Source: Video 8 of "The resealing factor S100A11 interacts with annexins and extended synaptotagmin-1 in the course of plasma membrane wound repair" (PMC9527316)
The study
The authors rupture the plasma membrane of single cultured human endothelial cells with a laser and test what S100A11, a calcium-binding protein, does in the response.

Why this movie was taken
It tests a shortened S100A11 (ΔCTM) designed to lack the C-terminal extension, the proposed annexin-binding sequence. The cell is an EA.hy926 cell (HUVEC x A549 fusion line) with S100A11 knocked out by CRISPR/Cas, transfected with YFP-S100A11 ΔCTM, in buffer with 2.5 mM calcium. Left: YFP-S100A11 ΔCTM (cyan). Right, same field: FM4-64 (red fire colours), a cell-impermeant dye that fluoresces in membranes and can enter through a wound to label internal membranes. The white triangle marks the 820 nm laser target at the cell edge. Confocal imaging, 1.56 s per frame, 120 frames; the printed clock (read as min:s) runs from -00:02 to 03:04, with wounding at 0. Scale bar 10 µm in the matching figure.

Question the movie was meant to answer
After a laser wound, does the distribution of the truncated protein change, and where and for how long does dye signal change in the cell?

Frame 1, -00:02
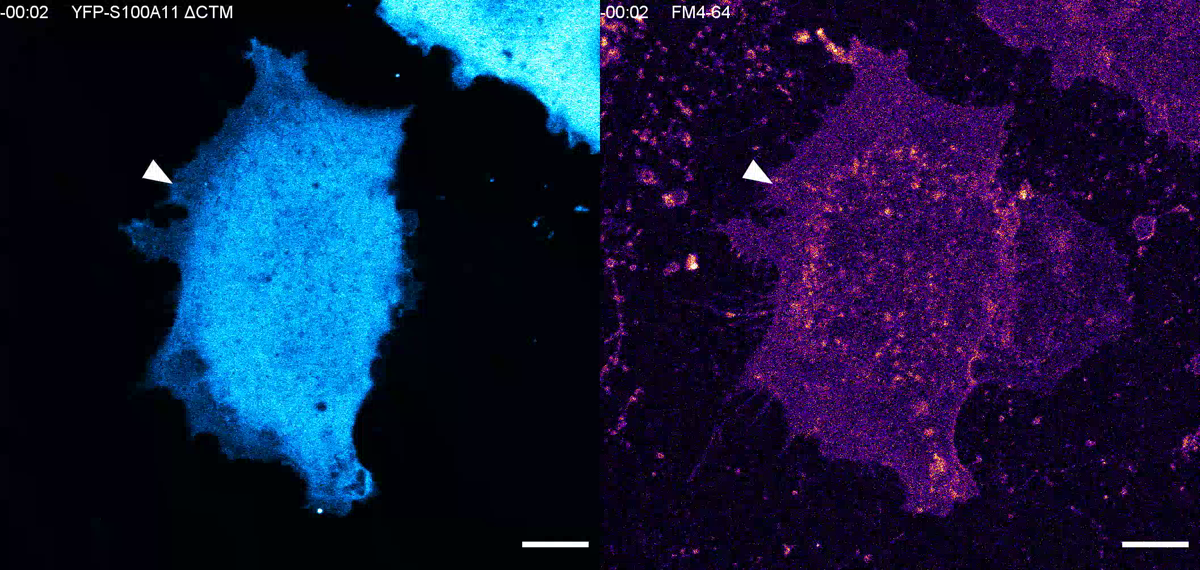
This endothelial cell is intact, and its plasma membrane still separates about 100 nM resting cytosolic calcium (the typical value) from 2.5 mM outside. A laser hole would let calcium rush down that gradient. In other work, the influx drives annexins onto exposed acidic phospholipids and triggers exocytosis and actin remodelling that help close the wound. S100A11 is a dimeric EF-hand protein; calcium opens a surface that can bind an annexin's N-terminal tail, so one dimer could bridge two annexins and the membranes they hold. The ΔCTM protein should still sense calcium but lacks the proposed annexin-binding extension, and with endogenous S100A11 knocked out, the cell tests whether recruitment and resealing need that link.

At rest, YFP-S100A11 ΔCTM is diffuse through the cell body, with no enrichment at the targeted edge. Its weaker signal in peripheral lamellae, including the target, fits less cytosol in the optical section, and the small dark spots are probably organelles that exclude it. FM4-64 weakly labels the cell surface, while the brighter puncta are probably endosomes that took up dye before wounding, so later entry must be judged against this baseline. The adjoining cell on the side away from the target carries dye but almost no YFP, so it is probably untransfected.

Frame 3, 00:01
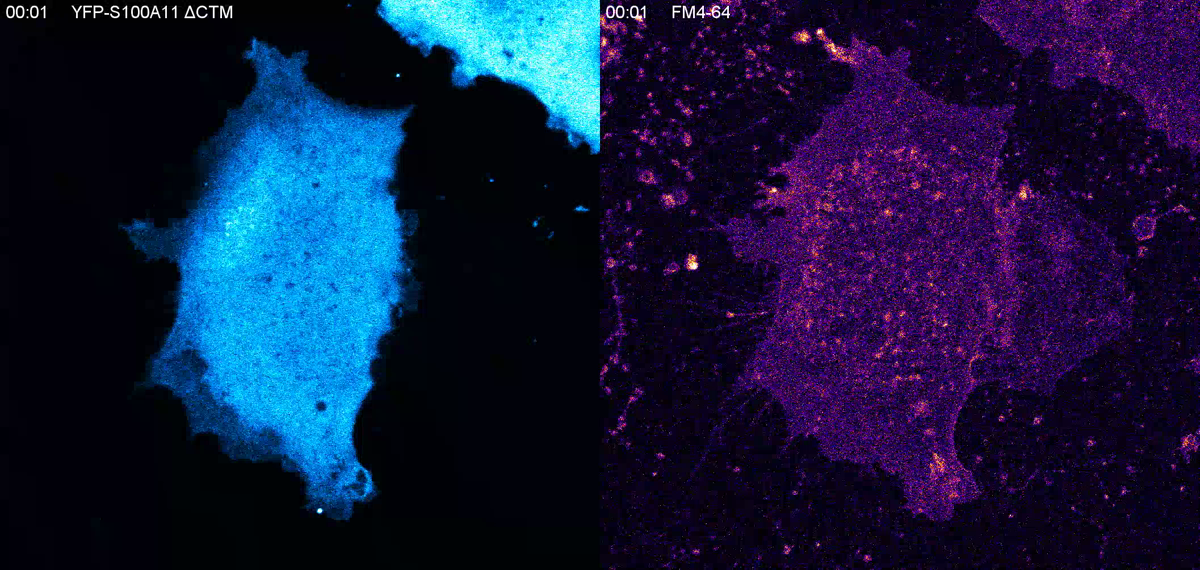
The plasma membrane has been breached at the targeted edge, and calcium is probably already spreading inward. FM4-64 now forms a small bright focus at the target that was absent at baseline, as expected if dye is binding newly exposed or damaged membrane. Deeper in, dye signal has risen only faintly, out to about 14 µm from the target, so labelling is centred on the wound.

YFP-S100A11 ΔCTM redistributes within one frame interval. It brightens in a zone of cell body about 12 µm inward from the target, with fine bright spots, while the thin lamella at the wound loses YFP though FM4-64 still marks membrane there. Calcium could cross that distance in about a second, so the truncated protein is probably binding partners there without its annexin link. In companion recordings full-length S100A11 makes similar spots, which partly coincide with E-Syt1 puncta, probably contacts between ER and plasma membrane, whereas a YFP-S100A11 mutant called CM, probably disabled for calcium binding, makes no such zone. Displaced cytoplasm alone is therefore a weaker explanation. The lamella's loss also occurs at the target with that mutant, so it more likely reflects leakage or laser bleaching. So far the protein has not gathered at the wound rim itself.

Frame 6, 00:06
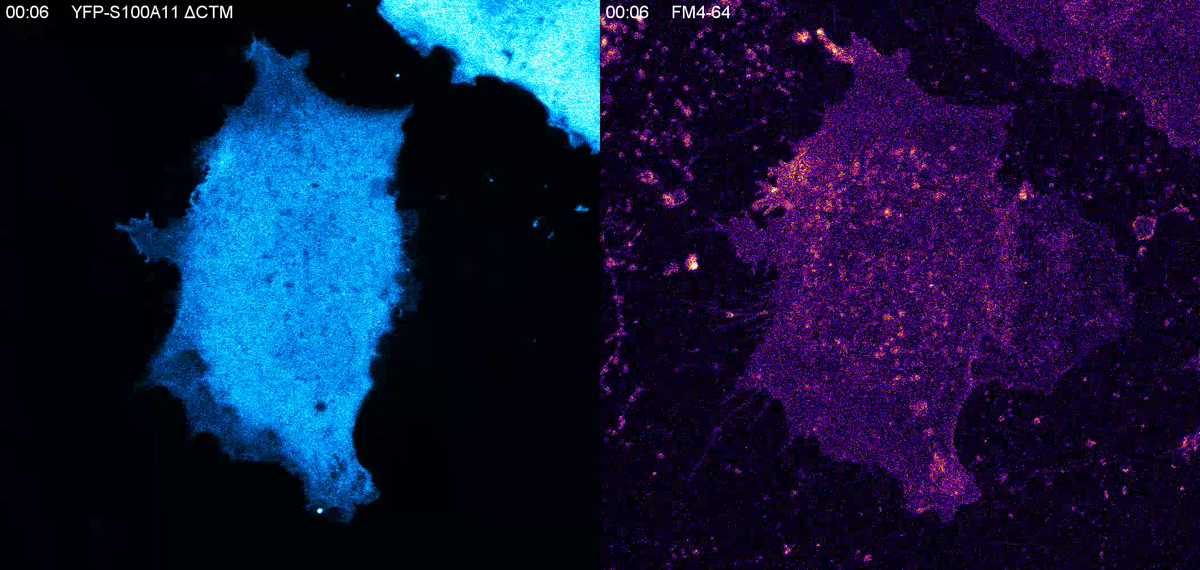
The wound is now admitting dye, and the truncated S100A11 moves from its first, deep zone out to the wound itself. FM4-64 spreads from its focus at the target into nearby cytoplasm by 00:04 and is brighter still at 00:06. It is probably labelling internal membranes through an unsealed hole, although membrane exposed or added by exocytosis could contribute. The distant cell body shows no comparable rise.

The YFP-S100A11 ΔCTM zone stretches along the wounded side at 00:03, and its fine spots disperse by 00:04 as YFP returns to the cytoplasm just behind the wound. The outermost part of the damaged lamella does not refill: it keeps less than a third of its YFP although dye-labelled membrane stays in place. The cell body is therefore probably no longer freely connected to it, or its torn membrane cannot hold cytosol.

By 00:06 the YFP-filled edge is ragged and notched, probably from local membrane damage and cortical contraction. A patch 4–7 µm from the target is about 20% brighter than before wounding and overlaps the dye-rich area, so the protein is probably being recruited to the wound without its annexin-binding extension. Thicker cytoplasm could add to the signal.

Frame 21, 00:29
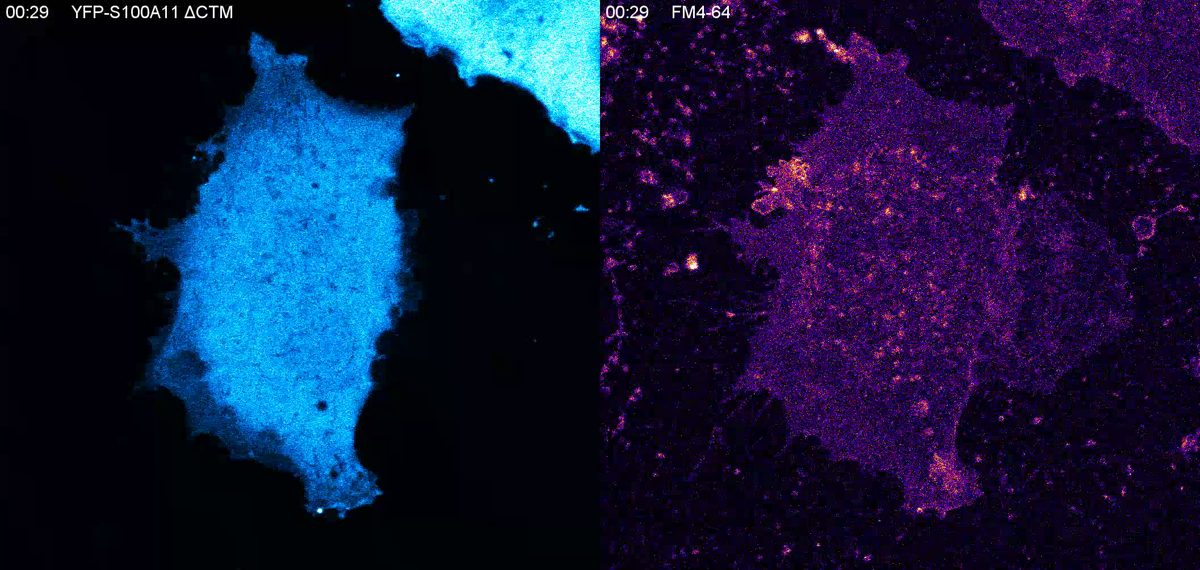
The cell is probably sealing the wound, or at least confining the damage: FM4-64 at the damaged margin stops rising by about 00:06–00:09 and then stays level, while the faint dye rise deeper in the cell subsides. An open hole would be expected to keep loading dye, as it does through the whole cell in a companion recording of a cell without S100A11. Retained dye stays fluorescent in membrane, so its persistence does not mean the hole is still open. The label resolves into ring-like outlines, which could be swollen vesicles, blebs or folded damaged membrane.

The YFP-S100A11 ΔCTM patch intensifies at the wound and peaks at about 00:07–00:10, becoming ragged projections as the YFP-filled cytoplasm separates behind it. It is down to about half by 00:14–00:18, leaving thin strands and a dot by 00:29. The truncated protein is therefore recruited to the wound, but only briefly. Full-length S100A11 in a companion recording also brightens at the wound and fades to a thin line by about 00:29, so the short stay is not a sign of the missing annexin link. Falling calcium after closure is the likelier cause. Much of the dye-rich membrane now lies outside the YFP-filled cytoplasm, as if the cell were walling off its damaged lamella.

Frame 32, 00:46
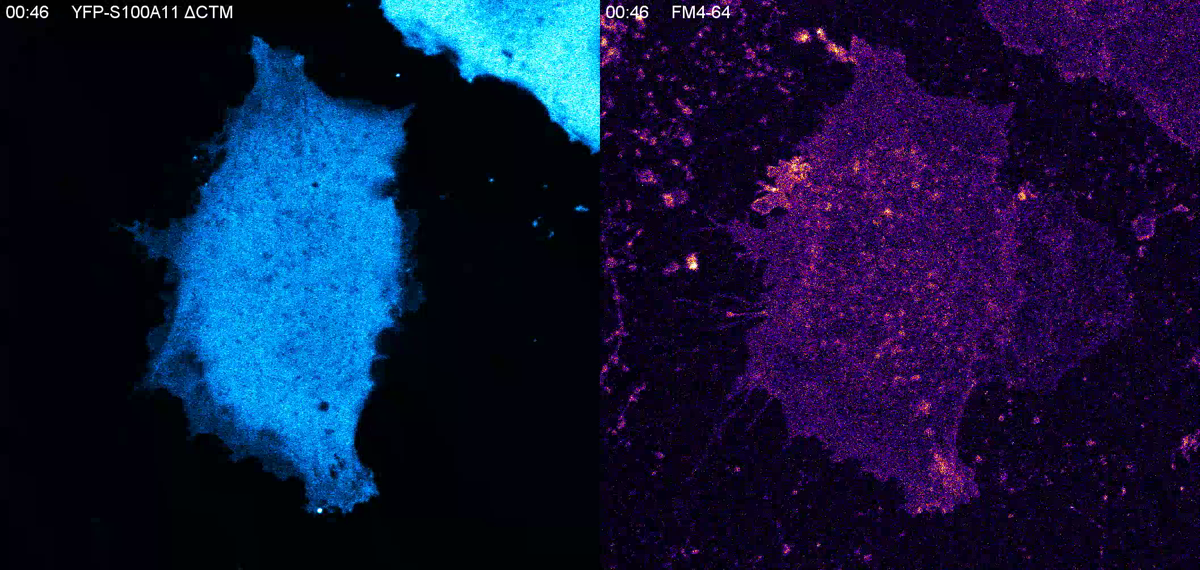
The cell appears to have settled into a confined, probably resealed state: FM4-64 stays level in the same compact cluster with ring-like outlines at the damaged margin, with no spread into neighbouring cytoplasm. An open hole would be expected to keep labelling deeper membranes, so the plateau strengthens the case for sealing. The rings keep roughly their shape and place, so this damaged membrane is being neither visibly shed nor taken back in.

YFP-S100A11 ΔCTM remains diffuse in the cell body, while the strands beyond the cytoplasmic boundary at the wound go on fading, so the last recruited or trapped protein is leaving or bleaching. Calcium has probably fallen back toward rest, which would remove the drive for binding. The whole cell's YFP dims slightly, but the unwounded YFP-expressing cell nearby dims at least as much, so imaging conditions rather than leakage explain it. Along the same side, away from the wound, a thin low-YFP lamella begins to spread from a previously smooth concave edge, which suggests that actin-driven protrusion still works there.

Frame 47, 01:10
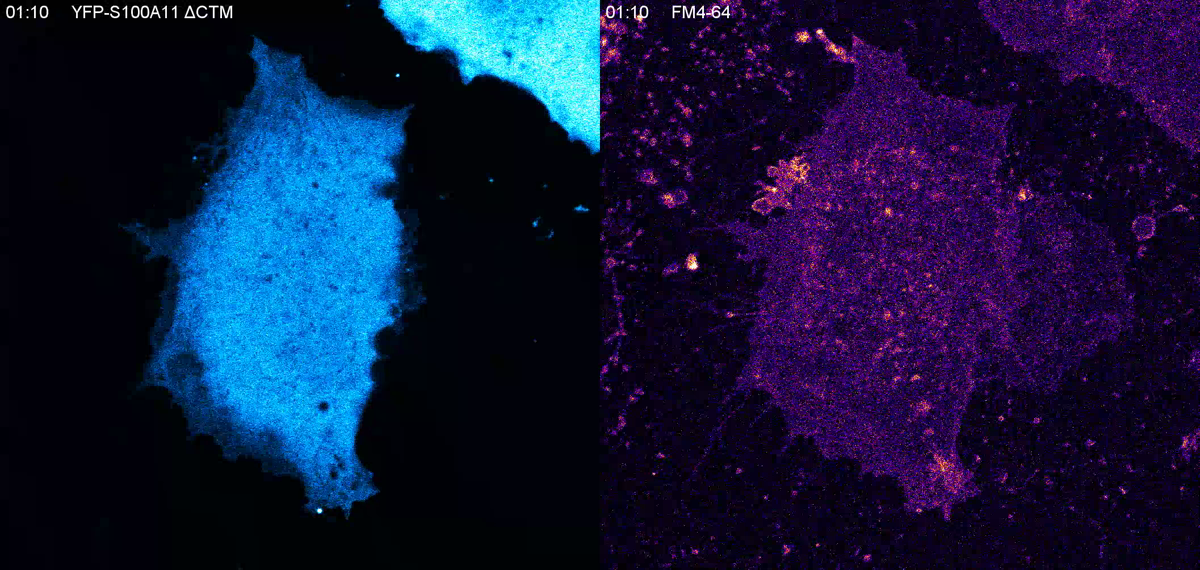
The cell holds its confined, probably resealed state for another 24 s. FM4-64 remains in the lobed, ring-like cluster at the damaged margin and does not advance into the cell body, so this membrane is apparently stable on this timescale. If it is to be shed or internalised, that is slower than the initial damage response.

YFP-S100A11 ΔCTM stays diffuse, and the strands beyond the cytoplasmic boundary fade further while a small dot persists. The bright YFP-filled cytoplasm behind the wound thins or draws back by about 1 µm, more than at the other edges, so the cell body is pulling slightly away from its damaged margin; a small change of focus could contribute. The thin lamella away from the wound keeps its spread. The cell also keeps most of its YFP, unlike the companion cell expressing the CM mutant, which lost about half of its YFP within 50 s and filled with dye. Resealing, if complete, therefore needs no lasting build-up of the truncated protein. Its brief presence at the wound may have helped, and annexins acting without S100A11, exocytosis or actin remodelling could also have contributed. This single cell cannot show whether closure was slower than with full-length S100A11.

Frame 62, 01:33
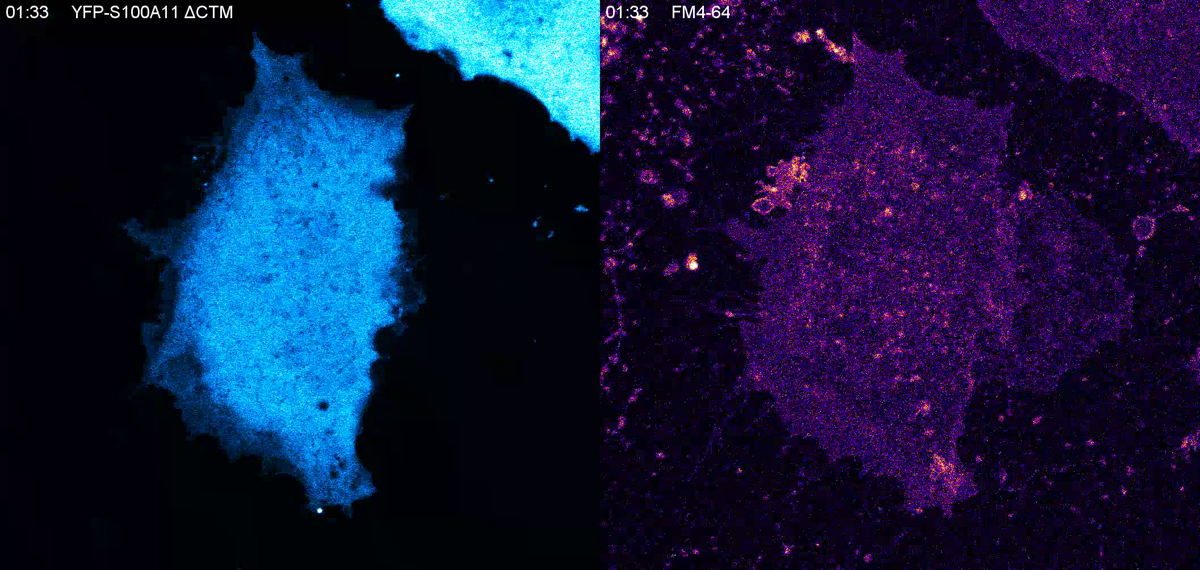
The cell remains in its confined, probably resealed state for another 23 s, and neither marker shows a new wound response. FM4-64 stays in the same ring-edged cluster at the damaged margin, with no front of label advancing into the cell body. Shifts among the internal puncta look like ordinary endosome movement or changes in focus rather than fresh dye entry. The outermost ring changes shape only slightly, so this membrane is somewhat flexible but is not visibly shed or taken back in.

YFP-S100A11 ΔCTM is still diffuse and does not concentrate beside the dye-rich membrane, and the cytoplasm behind the wound stops drawing back. Persistent damaged membrane is therefore not enough to hold the protein there. Full-length S100A11 likewise does not stay at the wound in a companion recording, so calcium back near rest explains this better than the missing annexin link. Away from the wound, on the same side, the thin lamella extends by roughly another half micrometre, which suggests that the cortex is still capable of normal actin-driven edge movement, with no sign of collapse.

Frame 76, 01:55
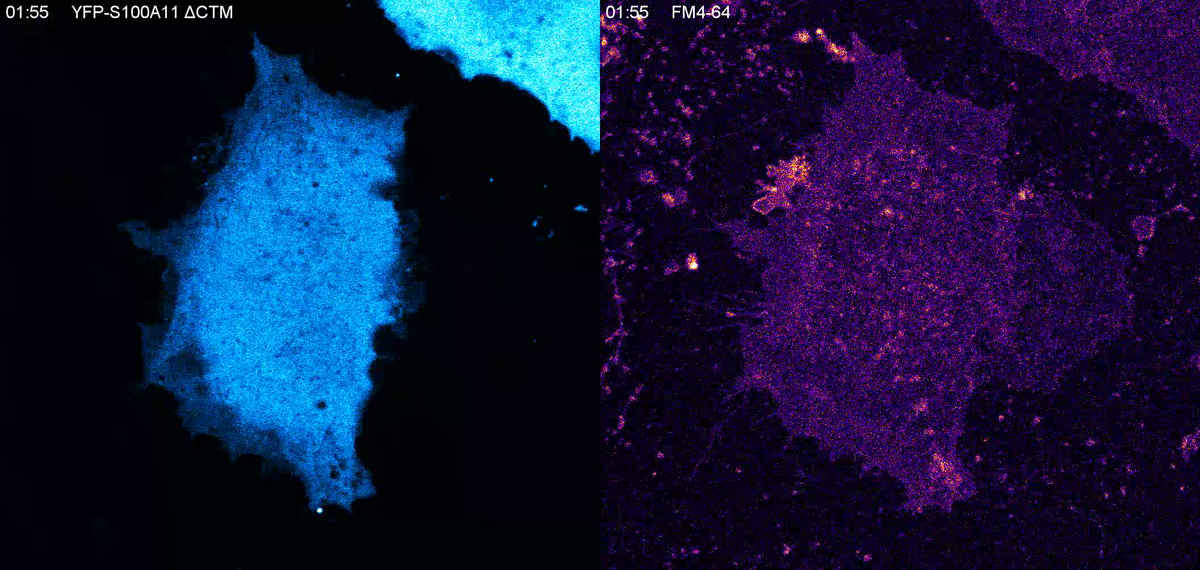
The cell stays in its confined, probably resealed state for another 22 s. FM4-64 is still held in the cluster at the damaged margin, with no label advancing into the cell body. The cluster's outermost ring becomes slightly more angular and elongated, but a dye-lined ring lying away from the wound, beyond the adjoining untransfected cell, also changes outline. The wound ring's movement is therefore better read as passive flexing of loose or swollen membrane than as active removal by repair machinery.

YFP-S100A11 ΔCTM remains diffuse, with no renewed accumulation beside this membrane. Its signal dips a little across the cell, but the unwounded YFP-expressing cell nearby dips in step, and an earlier dip at 00:46 had recovered, so imaging fluctuation explains it better than leakage, although a very slow leak cannot be excluded. The thin lamella away from the wound on the same side extends by about another half micrometre and fills out at its corner, so the cell still supports and advances its periphery. Any slower remodelling of the damaged membrane has not visibly begun.

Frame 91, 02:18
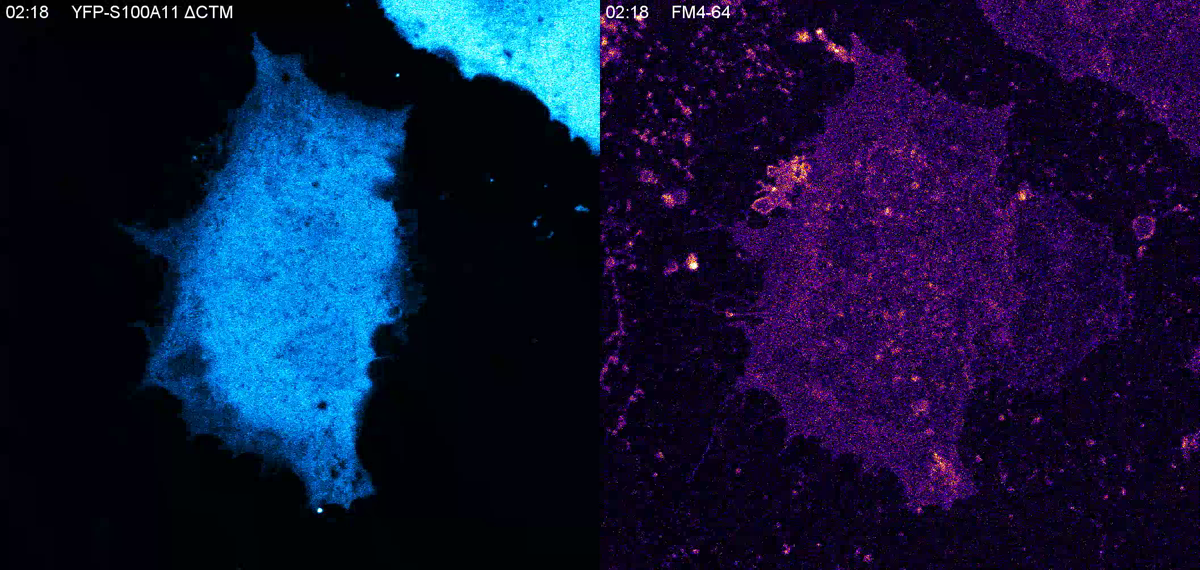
The cell keeps its wound confined, but its edge on the wounded side is now pulling back locally. The lamella that had been spreading away from the wound narrows from about 02:03, and by 02:18 its margin is concave, with a thin YFP-containing spike left where the sheet had been. The neighbouring projection, nearer the wound, also becomes thinner. This looks like actin protrusion giving way to retraction, with the spike probably held by a remaining adhesion. It could be ordinary edge turnover or a late contractile response to wounding. The rest of the cell keeps its outline, so this is not general collapse, but the lamella's earlier spread was only temporary.

FM4-64 stays in the ring-edged cluster at the damaged margin without advancing inward, so the membrane that took up dye is still neither cleared nor admitting visibly more. YFP-S100A11 ΔCTM remains diffuse and is not enriched there or along the retracting edge, so this edge movement proceeds without visible accumulation of the truncated protein.

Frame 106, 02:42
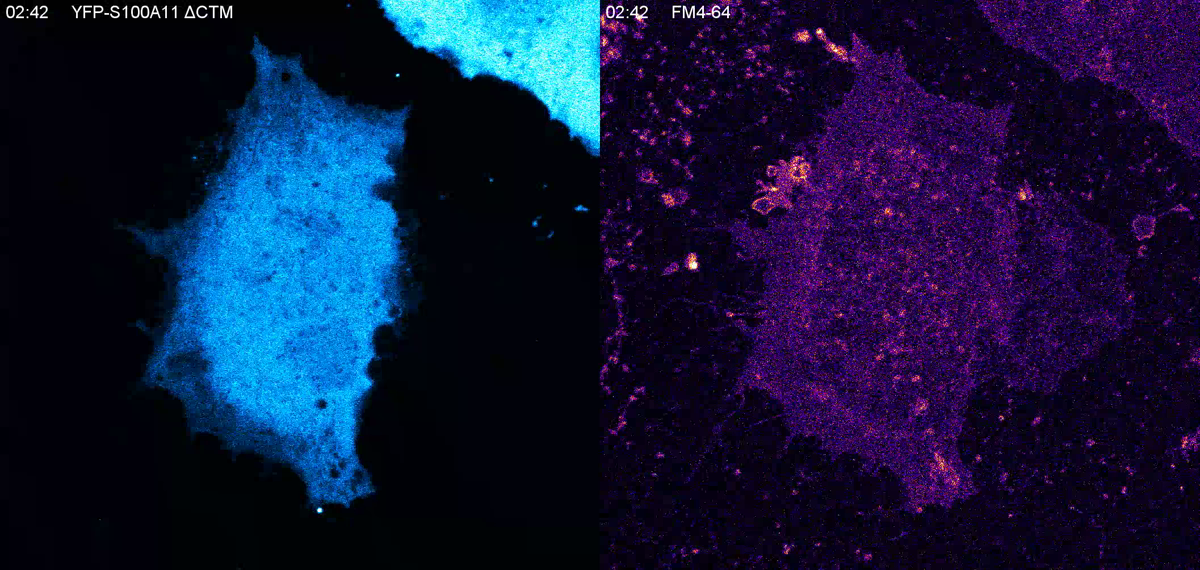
The cell stays in its confined, probably resealed state for another 24 s, and the edge retraction has largely stalled. The margin where the lamella withdrew is still concave, with a small spike remaining, but the concavity does not clearly deepen and the rest of the outline holds. Retraction that stops this way fits local edge turnover, with remaining adhesions probably resisting further pull, better than a spreading contractile response to the wound. Thin dye-labelled threads beyond this margin are probably membrane tethers still attached to the substrate.

FM4-64 stays in the ring-edged cluster, which keeps its lobes and position while puncta deeper in the cell only shuffle, so the damaged membrane is still neither cleared nor feeding visible label inward. YFP-S100A11 ΔCTM remains diffuse and absent from the cluster. Nearly three minutes after wounding, the truncated protein shows no late recruitment to replace its brief early redistribution.

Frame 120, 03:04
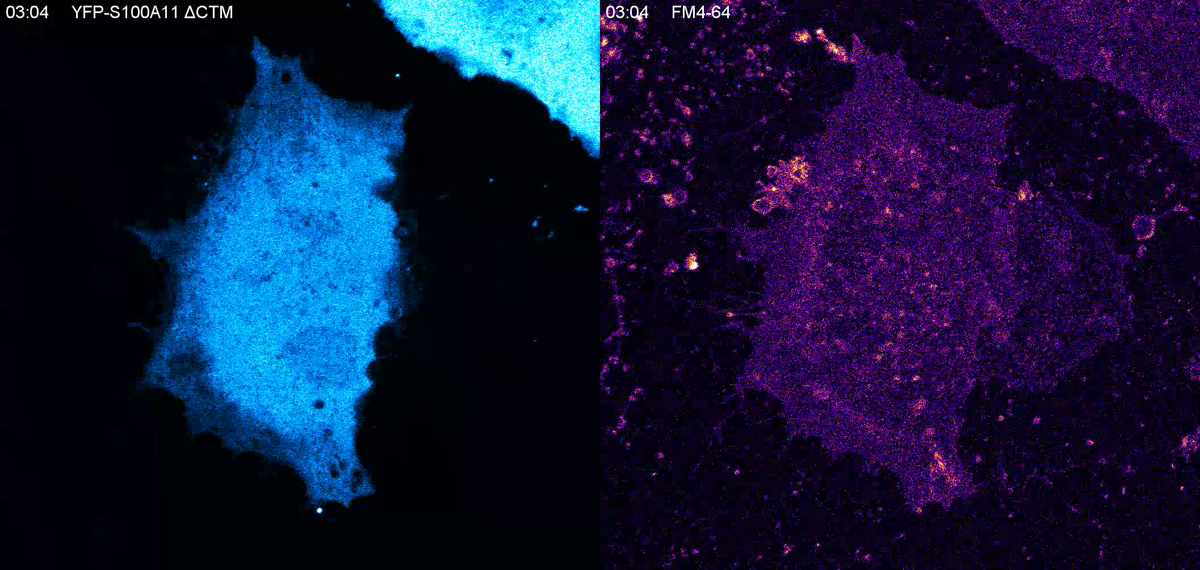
The cell ends the recording in the same confined, probably resealed state, with no new response over these last 22 s. FM4-64 stays in the ring-edged cluster at the damaged margin, whose outermost ring only flexes slightly, and internal puncta move without a front of label advancing from the wound. The retracted edge also holds its concave outline. A YFP-poor oval about 10 µm across, probably the nucleus, is now clearer in the cell body far from the wound, and thin margins all round look dimmer, so the optical section may have shifted upward; the peripheral dimming need not be leakage.

YFP-S100A11 ΔCTM remains diffuse and absent from the cluster. Over the whole movie, its visible response is confined to roughly the first 20 s, whereas dye-labelled membrane persists for three minutes. Recruitment, first inward and then at the wound, therefore did not require the proposed annexin-binding extension, and its short duration resembles that of full-length S100A11 in a companion recording. This cell limits dye entry, unlike companion cells lacking S100A11 or expressing the CM mutant, so the truncated protein is probably functional in repair. How reliably and how fast it restores closure needs many cells.

